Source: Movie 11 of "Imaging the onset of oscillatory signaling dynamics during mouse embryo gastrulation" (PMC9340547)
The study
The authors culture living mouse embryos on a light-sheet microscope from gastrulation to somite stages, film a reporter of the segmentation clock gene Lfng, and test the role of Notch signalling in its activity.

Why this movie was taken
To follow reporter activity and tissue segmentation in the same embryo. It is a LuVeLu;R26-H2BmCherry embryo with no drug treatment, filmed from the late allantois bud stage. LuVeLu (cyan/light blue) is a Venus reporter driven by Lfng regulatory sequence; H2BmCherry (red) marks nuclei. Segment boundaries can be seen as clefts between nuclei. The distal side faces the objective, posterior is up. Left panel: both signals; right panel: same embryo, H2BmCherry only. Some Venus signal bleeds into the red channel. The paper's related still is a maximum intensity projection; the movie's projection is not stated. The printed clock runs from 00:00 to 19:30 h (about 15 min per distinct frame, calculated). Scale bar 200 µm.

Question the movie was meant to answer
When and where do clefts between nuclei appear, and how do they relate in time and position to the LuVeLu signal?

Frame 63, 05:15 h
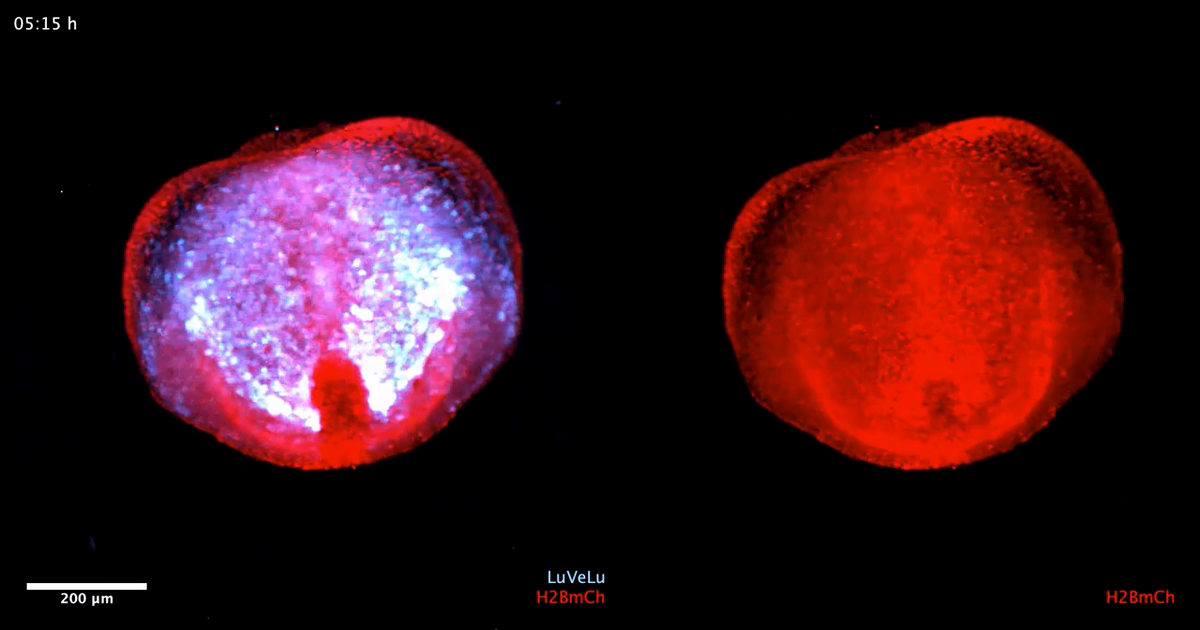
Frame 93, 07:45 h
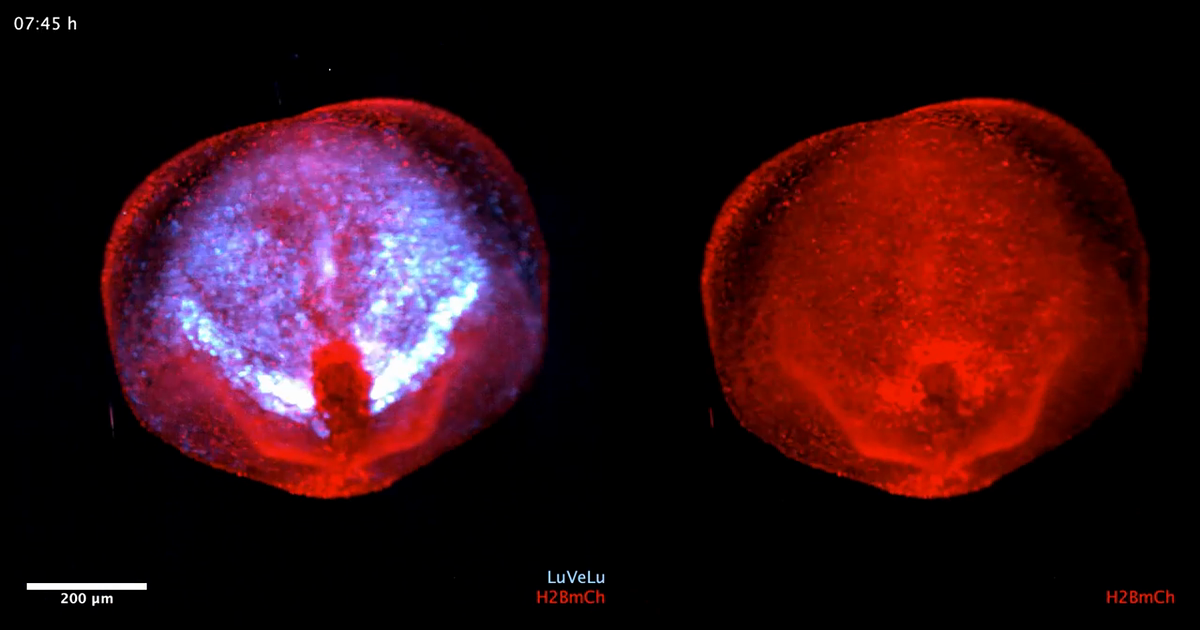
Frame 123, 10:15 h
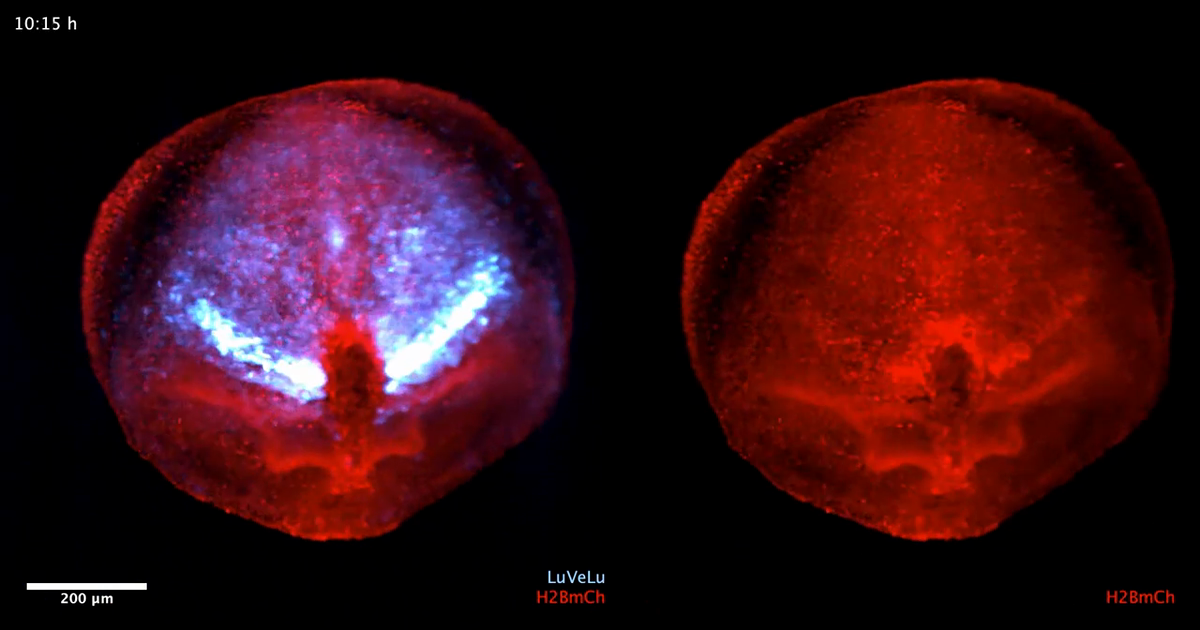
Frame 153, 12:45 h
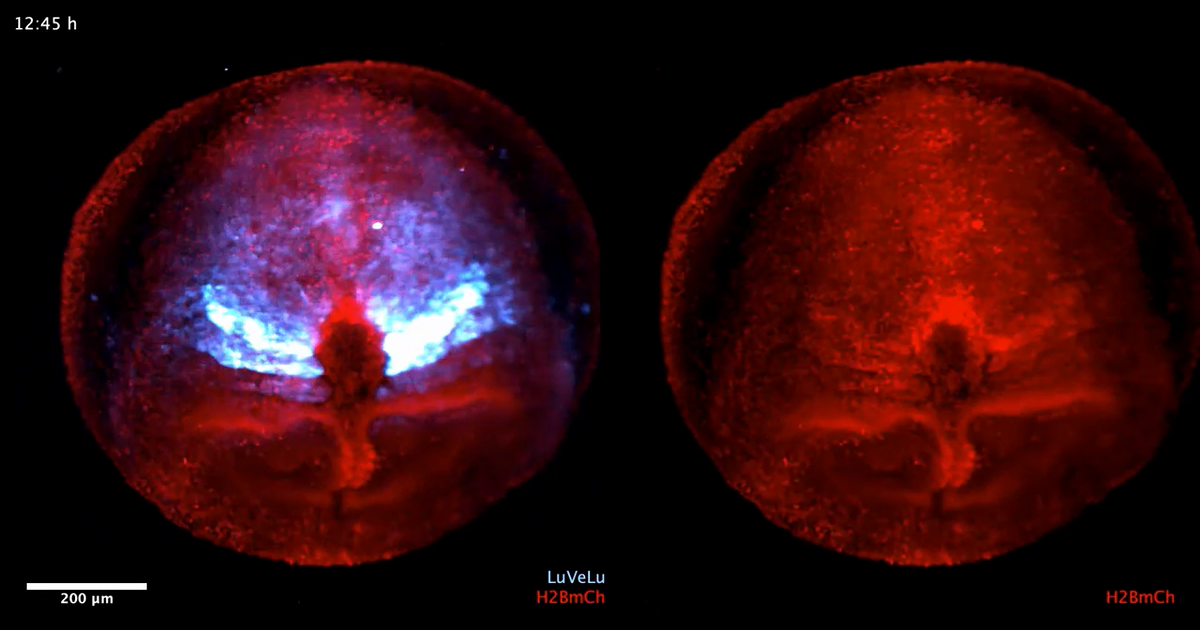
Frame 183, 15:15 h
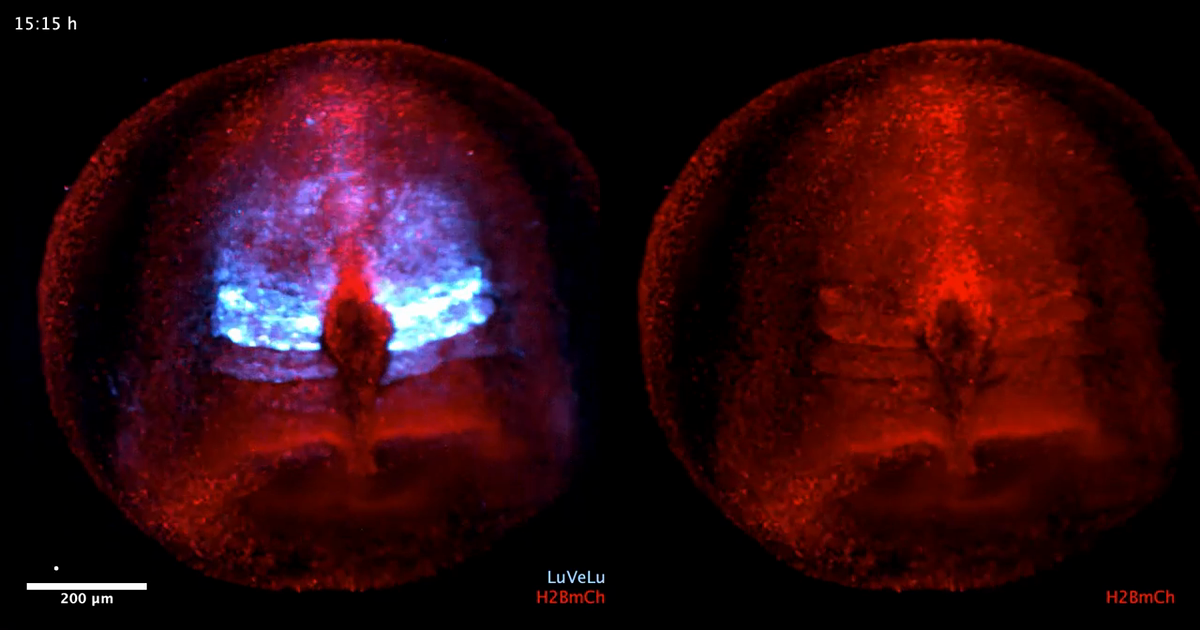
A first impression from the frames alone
A compact LuVeLu focus persists on the midline while flanking cells cycle, then vanishes. A small bright midline focus stands out from about 06:00 h and is conspicuous at 07:15, 09:30-10:00 and 11:30-12:15 h, including when neighbouring posterior cells are dim. It is weak or gone by about 13:15 h. Sampled frames hint that it is strongest near the flanking trough, but reduced contrast during the peak could mimic this. Inference: a streak or node-border population may express the reporter steadily or in a different phase, perhaps acting as an early progenitor or pacemaker-like zone. Greater thickness along the midline could also contribute.

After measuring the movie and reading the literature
A bright clock spot on one embryo's midline
In one filmed mouse embryo, and in none of five other movies checked, a small bright spot of the segmentation-clock reporter lies on the midline for about six hours; it pulses at the same 2.3-2.4 h rhythm as its surroundings, so it is not steady, and it is most likely a bright piece of primitive streak, though its tissue layer was not tested.

Two tests this claim needs could not be run: a re-slice of the stack to assign the layer, and same-view replicates. What follows is one embryo.

A small bright LuVeLu spot does sit on its midline from about 06:15 to 12:45 h. It measures about 25 by 40 µm, stays 125-155 µm behind the wedge tip, and at its three peaks is 1.95, 2.39 and 2.81 times its brighter flank; off-midline maxima are 1.61-1.78. At 06:00 h it was not yet detected (1.36).

It does not stay steady while neighbours cycle. It peaks three times in three cycles, at 07:15, 09:30 and 12:00 h, and falls by about a third between. Its period is 2.30-2.35 h, against 2.35 h for the field. A constant component under the cycling cannot be excluded, as troughs remain well above near flanks. Mesoderm 33 µm away shows no resolvable lag; at 150 µm the lag is about 1.1 h, nearly half a cycle. This explains why the spot seems to shine in the flanking trough. Simple cross-correlation was ambiguous by a period. Midline tissue 67-100 µm more posterior appears to peak 0.24-0.42 h earlier, so a leading pacemaker is not supported, though amplitude there is low.

The best reading, about 65%, is a bright stretch of primitive streak ridge seen nearly end-on. The paper places LuVeLu in streak and mesoderm, and Fig. 2D shows a LuVeLu-positive keel in another embryo. The identification is inferred. Several results count against it or leave it incomplete: all the other embryos have a streak, yet 0 of 5 movies show the spot; Movie 12, the only one filmed distally, has a midline strip that is dim; Movie 7's midline is mostly dark; and thickness alone does not brighten a maximum projection. The numeric negative is itself weak, because detector hits often lie at window edges and Movie 12 reaches 1.72. Red cannot decide, because Venus bleeds into it.

The nearest paper opened is the source. It already has streak expression, the midline wave origin and the distal lag. Fig. 4, which shows this embryo, gives a still at 16:15 h, after the spot has gone. What remains new is a transient local brightness in one embryo, with cause unknown. Figs 1 and 3 and several supplementary figures were not opened.

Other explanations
1. A steady bright component added to cycling tissue (12%): for, troughs stay at 135-140 while flanks within 58 µm are at 41-74; against as the whole explanation, a one-third fall between peaks in 3 of 3 cycles. Not separable without linear data or depth.
2. A distinct streak or node-border progenitor group with high reporter level and local clock phase (12%): fits the pixels as well as the best reading; no marker and no second embryo.
3. Pacemaker or wave origin (4%): for, it leads lateral cells and has a higher amplitude (24) than the posterior midline (11-12). Against, midline tissue 67 and 100 µm more posterior peaks 0.24 and 0.42 h earlier. That test is one embryo and about three low-amplitude cycles; it does not test causation.
4. Imaging artefact or other (7%): a mean-fused sheet seam would be a long line; debris would not cycle at the clock period or move with tissue for 6 h. Autofluorescence was not separately tested.
5. Nuclear density alone (contributor, not counted separately): midline red is 15-29% above flanks v two- to threefold for LuVeLu, but bleed-through prevents a clean test.

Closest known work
Nearest, opened: PMC9340547 (source). Same: reporter, stage, streak expression, midline wave origin and distal phase lag. Left as new: only a transient compact spot about twice as bright as its flanks in 1 embryo, with its cycling and position.
Opened, keyword passages only: PMC2776510 (Lfng in caudal PSM and cranial stripe; ingression through the streak), no midline focus found. PMC4299275 (Notch1/Dll1/NICD waves in mouse PSM), keyword search returned no match, so it tests little.
Not opened, abstracts only: PMC6340148 and PMC10911136 (Notch components in axial progenitors). Five searches showed no such report; the search is limited to openly licensed titles and abstracts.

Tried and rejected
Steady signal as the whole explanation: rejected, three of three peaks. Different period: not found. Pacemaker-like lead: not supported, more posterior midline peaks earlier (low amplitude). Cross-correlation lags: ambiguous by one period, so the fixed-period fit was used. Blue channel: saturated. H2B normalisation: bleed-through. DoG tracking after 13 h: locks onto the window edge or other structures. Detector in Movies 4, 7, 12: low values but often at window edges, so supporting only. Repeated frames: removed.

